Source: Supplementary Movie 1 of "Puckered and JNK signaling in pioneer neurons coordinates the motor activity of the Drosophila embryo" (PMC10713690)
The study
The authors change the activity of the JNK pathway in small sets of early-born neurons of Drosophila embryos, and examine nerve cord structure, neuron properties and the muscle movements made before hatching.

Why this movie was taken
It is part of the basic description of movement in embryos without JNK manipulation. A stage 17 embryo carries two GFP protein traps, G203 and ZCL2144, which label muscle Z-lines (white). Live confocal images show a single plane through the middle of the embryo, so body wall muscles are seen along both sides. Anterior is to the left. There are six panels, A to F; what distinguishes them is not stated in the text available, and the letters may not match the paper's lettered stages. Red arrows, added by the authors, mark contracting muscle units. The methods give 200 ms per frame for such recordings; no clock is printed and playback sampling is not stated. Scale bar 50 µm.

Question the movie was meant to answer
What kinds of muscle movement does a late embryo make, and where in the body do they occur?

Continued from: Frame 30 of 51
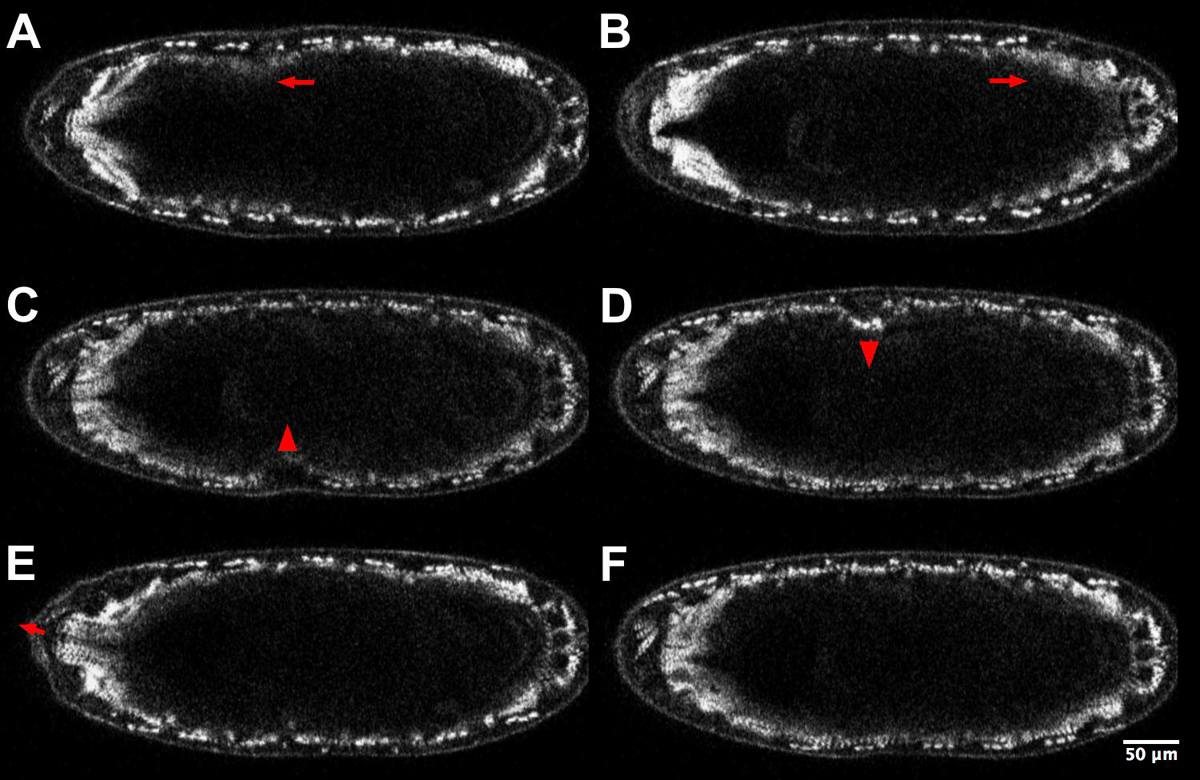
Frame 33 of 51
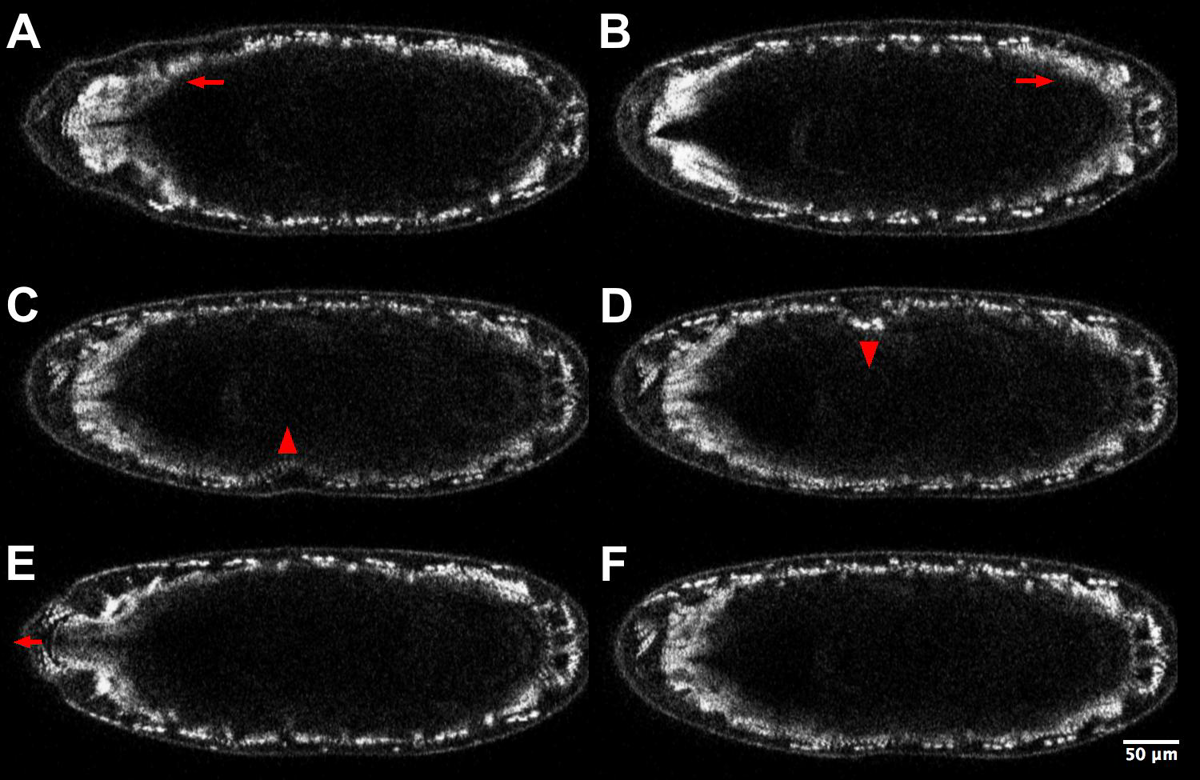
A's tail-to-head wave now reaches the head on both flanks. The shortening blocks move headward side by side, the trunk blocks behind them flatten, and the wall narrows into shoulders. As the wave arrives, the long arms of deep head muscle gather into compact clumps from frame 31, while their front end creeps forward only a few micrometres. Head motor units are therefore probably the last step of the same sequence, although pressure from behind could help crowd the muscle. The arrow advances about 80 µm, so the wave no longer speeds up.

E's head comes back toward the midline. Its front muscle shifts sideways by only about 5 µm, but its paired bundles become more alike and striated muscle ahead of them fills the narrow tip, probably as left and right drive becomes more equal.

In B, shortening edges tailward and the head muscle holds its place. C's pocket narrows slightly, D's local contraction persists, and F stays quiet.

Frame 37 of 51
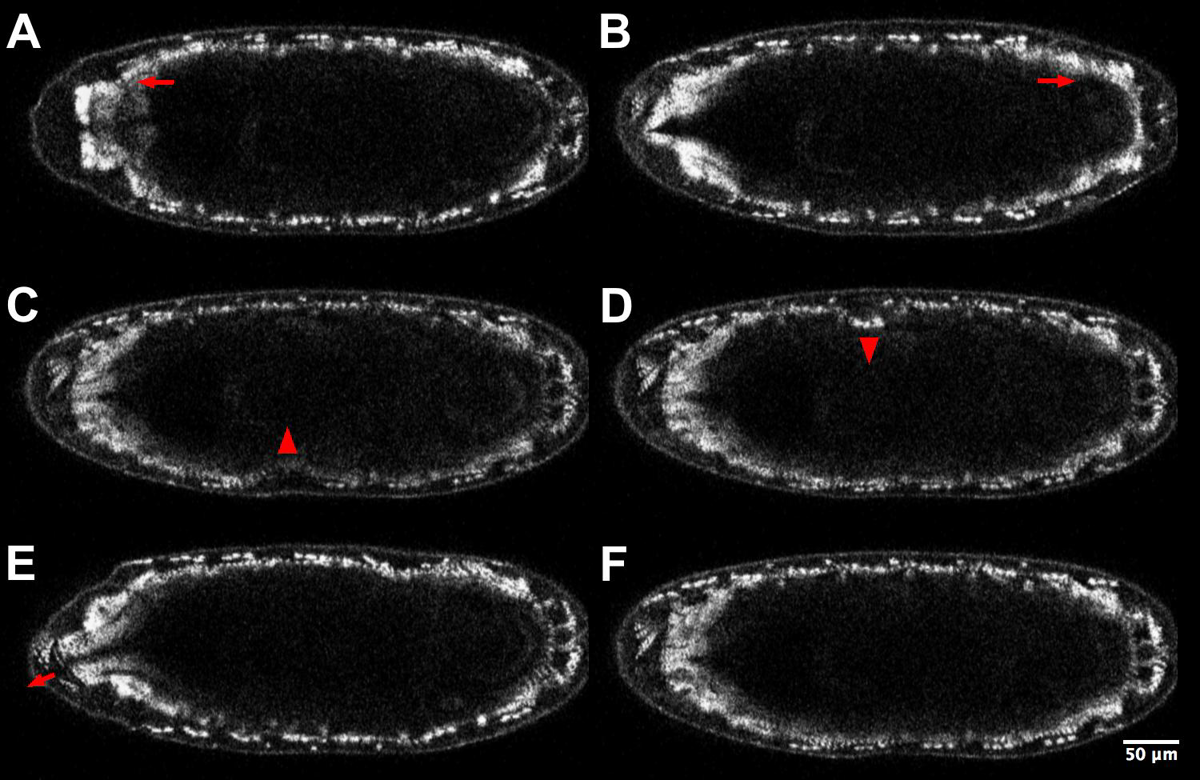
A's headward wave is now ending in compression of the head muscle. From frame 34 the paired clumps thicken and line up into a blunt front, which ends about 8 µm farther back while the narrowed wall rounds out and an unlabelled space opens ahead. Near-synchronous shortening on both sides probably pulls the muscle back while fluid or soft tissue fills the tip. The arrow advances only about 40 µm.

B's tailward wave ends in a similar way. By frame 35 labelled muscle bridges the two flanks just in front of the tail, and the tail structures behind it dim, perhaps partly by leaving the focal plane. The last segments therefore seem to contract together on both sides.

E's head stays near the midline until frame 36, then swings roughly 15 µm toward the flank its arrow indicates, as its bundles converge. Trunk muscle on that flank slides about 12-14 µm headward, against about 5 µm on the other. Anterior muscle therefore probably shortens more on the turning side, as in larval head sweeps (PMC3156121), with the trunk dragged along, while the opposite wall dents behind mid-body. This abrupt return favours repeated, active turning.

C's dent becomes shallower, D holds until a first hint of easing at frame 37, and F stays quiet.

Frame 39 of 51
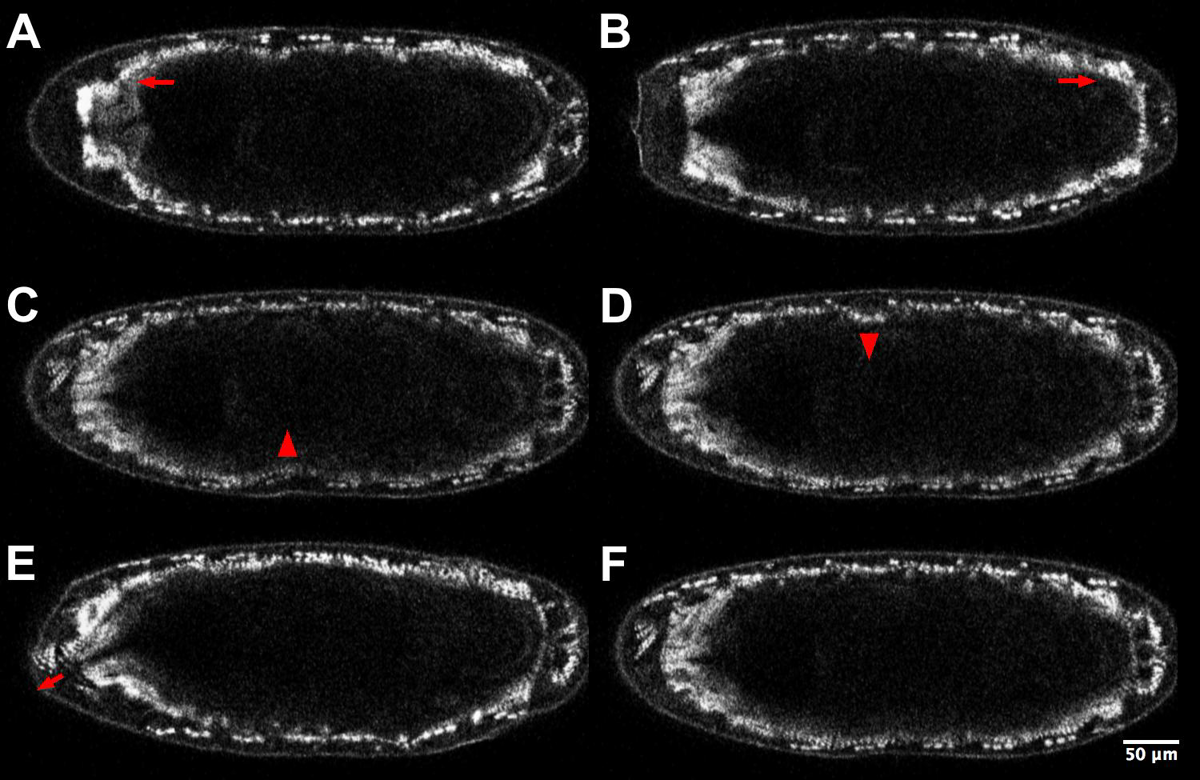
B's head now retracts while its tailward wave ends. The deep head muscle moves about 30 µm backward on both sides, in similar steps over two frames, and the rounded tip flattens and puckers behind it. Trunk muscle on both flanks slides the other way, about 5 µm headward, so head and trunk again draw together. Muscle still bridges the flanks just in front of the tail, and the arrow advances only about 20 µm. Bilateral head retractors are probably firing again, perhaps as the next step of the sequence, though coupling to the wave is unproven. In A, the tip wall instead rounds out while the head muscle stays compressed, so wall and deep muscle recover separately.

E keeps its head turned as a sharp notch forms in the posterior wall on the flank it turns toward, and the earlier dent opposite smooths. The headward pull on the turning flank has now reached the tail, and at frame 39 a thin striated band joins the two flanks in front of it, as in B. The bend thus involves the whole turning side, and the last segments are probably shortening or shifting too, though a tilt through the focal plane could reveal the band.

The held units in both C and D now begin to relax: their muscles bow inward less, and D's dims, without recruiting neighbours. F stays quiet.

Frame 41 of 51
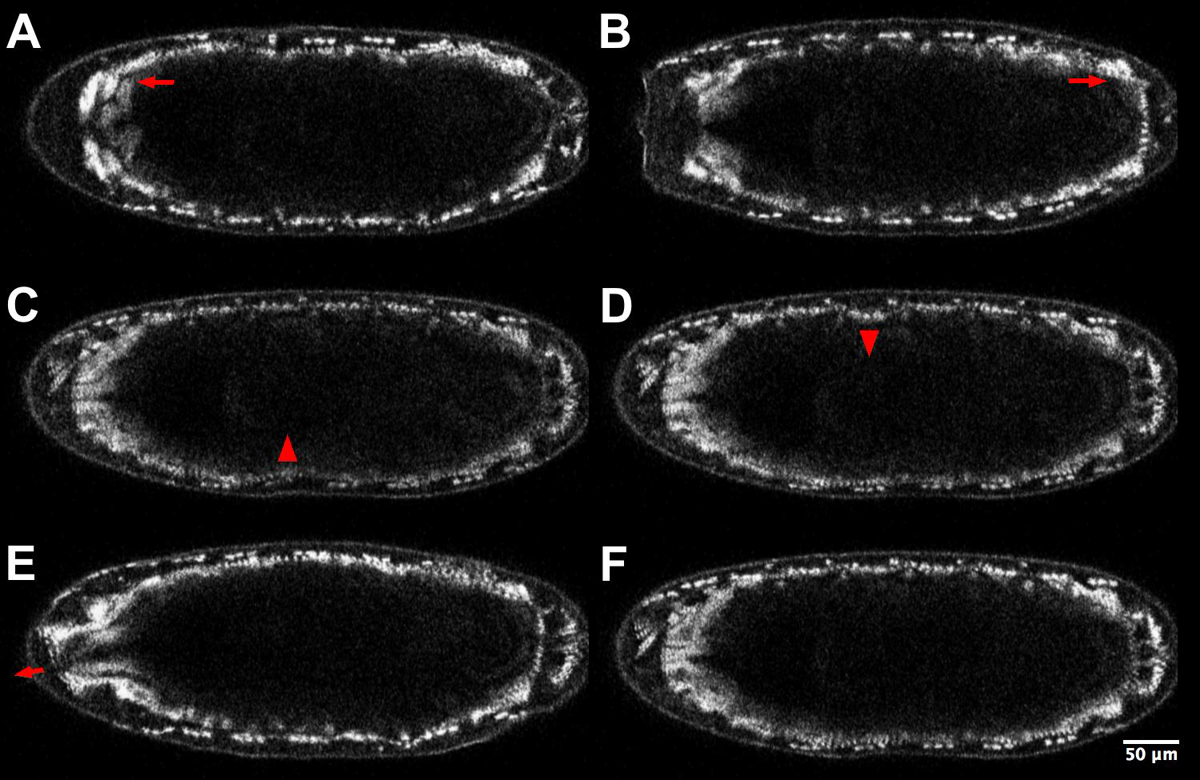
E's head is swinging back from its turned flank toward the midline, and the front muscle also pushes forward. The anterior muscle moves roughly 10-15 µm in two steps, the tip wall rounds out ahead of it, and the inner bundles come to lie almost parallel. Weaker drive to the turning side, renewed drive opposite or fluid pressure could each do this. The sharp posterior notch softens as the head straightens, which fits the trunk having joined the bend, although the striated band in front of the tail remains.

B's head retraction has reached its limit. Both deep bundles move only a few micrometres farther back, while the tip wall caves in slightly between two corners. Muscle still bridges the flanks before the tail, so head and tail shortening overlap here.

In A, the blunt head front loosens into a curved pair of bundles and the shoulders widen without a clear forward return. The front trunk muscle on both flanks meanwhile starts to slide back toward the tail, by about 5-9 µm, so the segments gathered by the wave are probably relaxing. C's dent and D's unit ease further; F stays quiet.

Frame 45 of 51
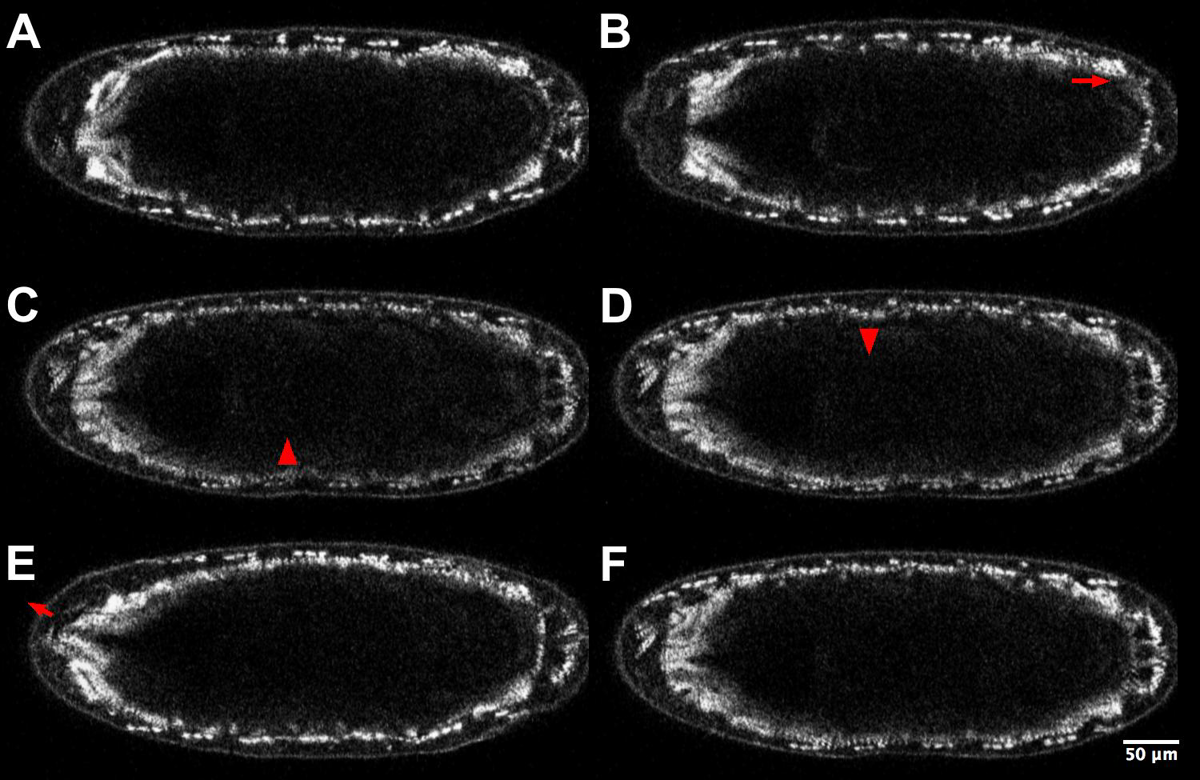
E's head does not stop at the midline but crosses to the opposite flank, so renewed drive to the muscles on that side is now likelier than passive recoil. Over about four frames the meeting point of the paired bundles moves roughly 15-20 µm sideways, reaching the midline near frame 43. The bundle on the new side stays gathered, while the one on the old side straightens and spreads, and the trunk muscle of the old side slides about 6 µm back toward the tail. Alternating left-right motor output probably produces this head swinging, and the posterior notch has largely smoothed.

In A, the muscles relax after the wave: compact head clumps lengthen into slender arms that meet at the midline, though their front stays back, and front trunk muscle on both flanks slides a further 15 µm or so tailward, undoing part of the wave's headward shift. The authors' arrow disappears.

B's caved-in tip pushes out by about 15-20 µm over frames 44-45 while the deep muscle remains retracted, so fluid or soft tissue probably refills it. The muscle bridge before the tail dims, perhaps from early relaxation or a focal shift.

D's unit eases further, C's is almost flat again, and F stays quiet.

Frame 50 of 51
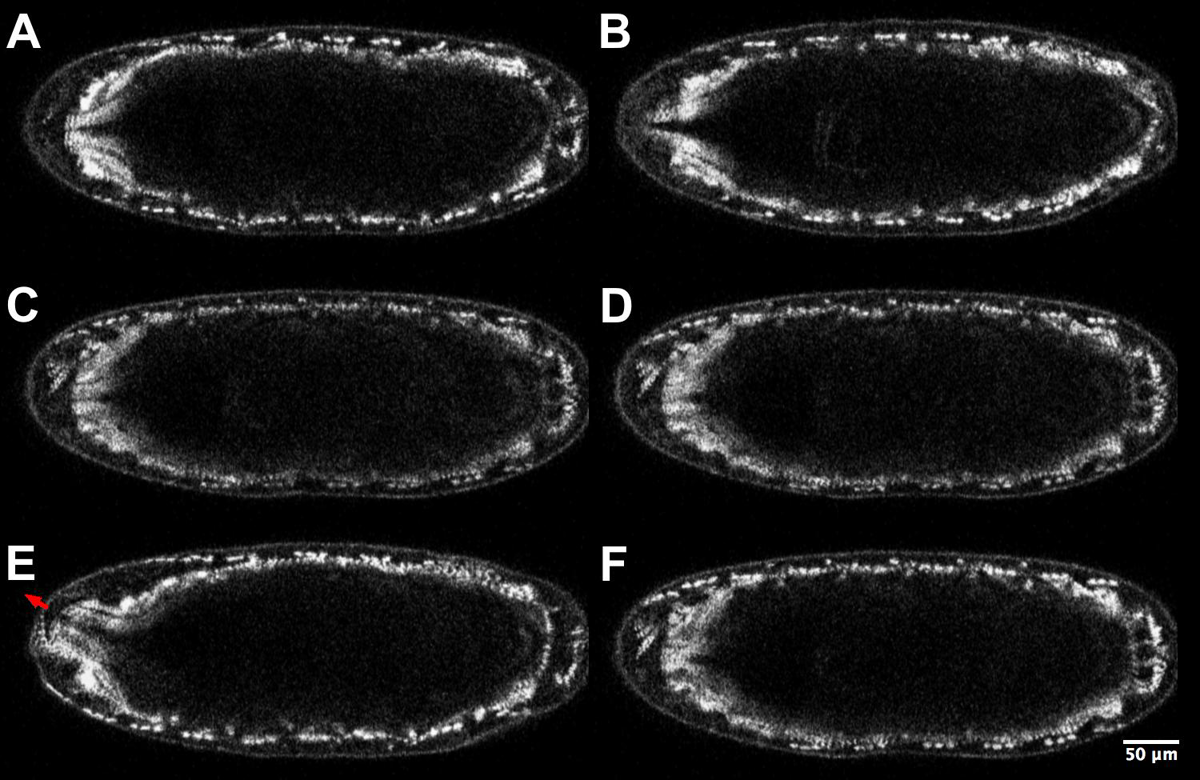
In E, the head swing ends in one-sided bending rather than stopping past the midline. Over frames 46-49 the front muscle moves further toward the arrowed flank and the bundle there buckles into a fold. At frame 50 the front muscle pushes abruptly into the tip, the opposite bundle clumps and the wall puckers, probably because both sides now pull, unequally.

B's retractors relax: its deep head muscle returns about 35 µm forward, mostly by frame 48, and narrows to a midline point as the tip rounds out. The bridge before the tail shifts tailward and the wave arrow goes, so both ends are probably recovering. In A, striated muscle appears at the midline by frame 46, and the bundles reach about 10 µm farther forward by frame 50, though focus may contribute.

C and D lose their arrowheads as their units settle. C's muscle lies flat again, while D's still sits about 5 µm inward, so its relaxation is slower or incomplete. F stays quiet.

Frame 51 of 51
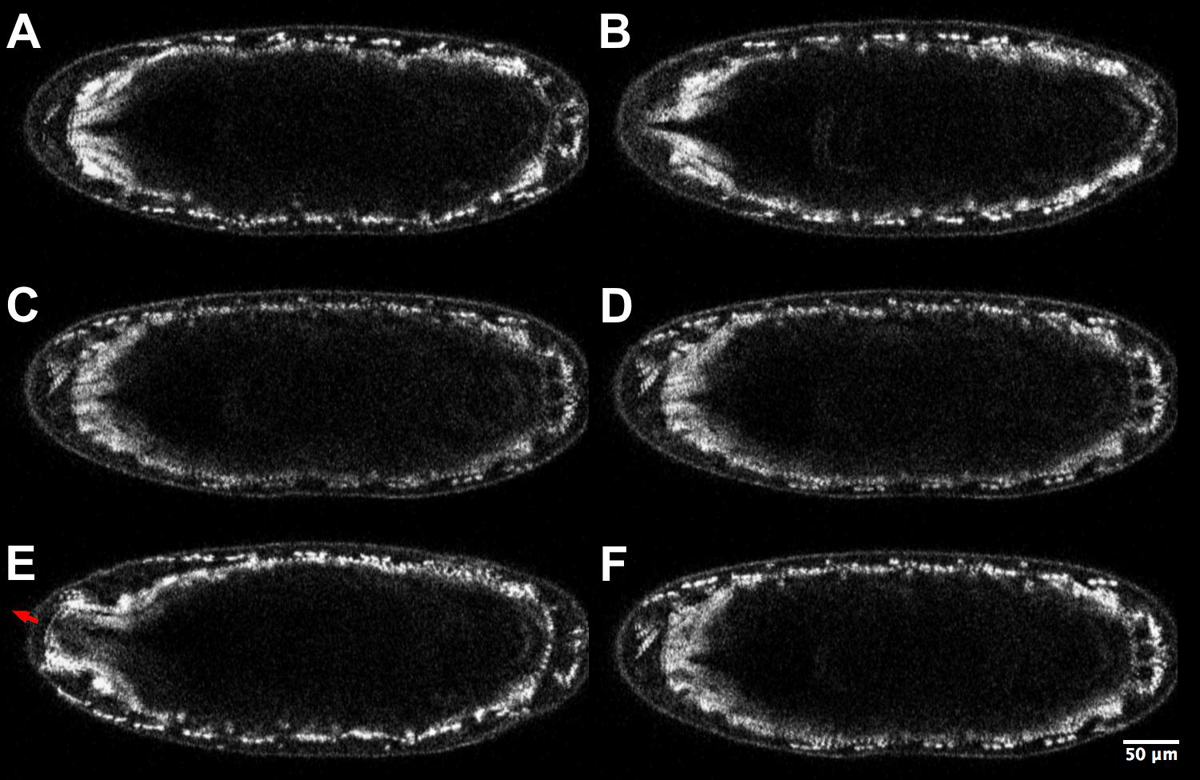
Embryo E's head spreads open in this last step, so the uneven pull inferred at frame 50 gives way quickly. The two front bundles move apart, each by roughly 5-15 µm, and an unlabelled space appears between them behind a thin labelled front, while the puckered wall fills out into a round tip. The clump on the flank opposite the arrowed one slides about 10 µm tailward, but the fold on the arrowed side stays gathered. Relaxation of muscles holding the tip in, helped by fluid pressure, probably expands the head; active spreading by the paired bundles, or a slight roll through the focal plane, could also explain it.

A and B change little, so their heads are near rest after their waves, and C, D and F are quiet. The movie therefore shows local unit contractions, two-sided head retraction, head swings and waves in both directions. The neural control behind them remains inferred, because only muscle is labelled.

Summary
In late embryos, segmentally repeated body wall muscles shorten singly, in left-right pairs or in sequence; motor neurons in the unlabelled nerve cord probably drive them. If every 200 ms frame was kept, the movie lasts about 10 s. Single units near mid-body shortened from about frame 2 in C and frame 8 in D and held without recruiting neighbours; both began relaxing near frames 37-39. Deep head muscle retracted on both sides in A (frame 14), E and F (frame 16); F recovered by frame 19. B's head retracted from frame 7 while its trunk slid 30-50 µm headward, a pull that spread from front to tail by about frame 12. Its head then surged forward (frame 16) and a wave of shortening ran tailward (about frames 17-31, lingering before the tail), carrying each block back 40-80 µm. A's wave ran headward (about frames 20-33), led at the rear by the unarrowed flank, sped up through the trunk and ended in compressed head muscle (frame 37). E's head swung repeatedly from side to side (frames 21-50), dragging the trunk on the turning side (frames 36-38). B's head retracted again (frames 38-39). A and B then relaxed.

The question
The movie answers partly: it clearly shows kinds and places of movement, but not how common each is. Local one-sided contractions occur near mid-body (C and D, frames 16 and 30). Two-sided retraction affects the head (E and F, frame 16; B, frame 39), and unequal sides turn it (E, frames 30, 39 and 51). Waves cross the trunk tailward (B, frames 16, 30 and 39) and headward (A, frames 30-39). These match the three types the authors' legend names: unilateral contractions, head turning with mouth hook pinching, and peristalsis. C, D, F and, at frame 1, B match in fine muscle detail, so the panels are probably clips of one embryo. One plane misses other muscles, the clips were selected, and control by neurons is inferred.

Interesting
1. The units in C and D stay shortened for about 30-35 frames (perhaps 6-7 s), while F's retraction lasts only a few. This could mean sustained firing of one motor neuron, or contraction arising in muscle. The persistence is clear, the cause unknown. Imaging calcium in motor neurons and muscle together, with synaptic transmission blocked, would separate these.

2. Head retraction is not one movement. In F the trunk does not move, so mouthpart muscles may act alone; in A the front trunk is drawn about 8 µm toward the head, and in B 30-50 µm. Anterior body wall muscle probably joins in by degrees. I am fairly sure of the displacements, less sure which muscles act. Imaging calcium in mouth hook and thoracic muscles together would show it.

3. Head movements adjoin waves: B's head surges forward as its tailward wave starts and retracts as it ends, and A's head muscle eases forward before its wave arrives, then is compressed by it. Crawling larvae move head and tail together at the start of a forward wave (PMC4959844). One central program might link them, or pressure might: B's collapsed tip refills at frames 44-45 while deep muscle stays retracted. This rests on two waves. Timing many waves, then silencing head motor neurons, would test it.

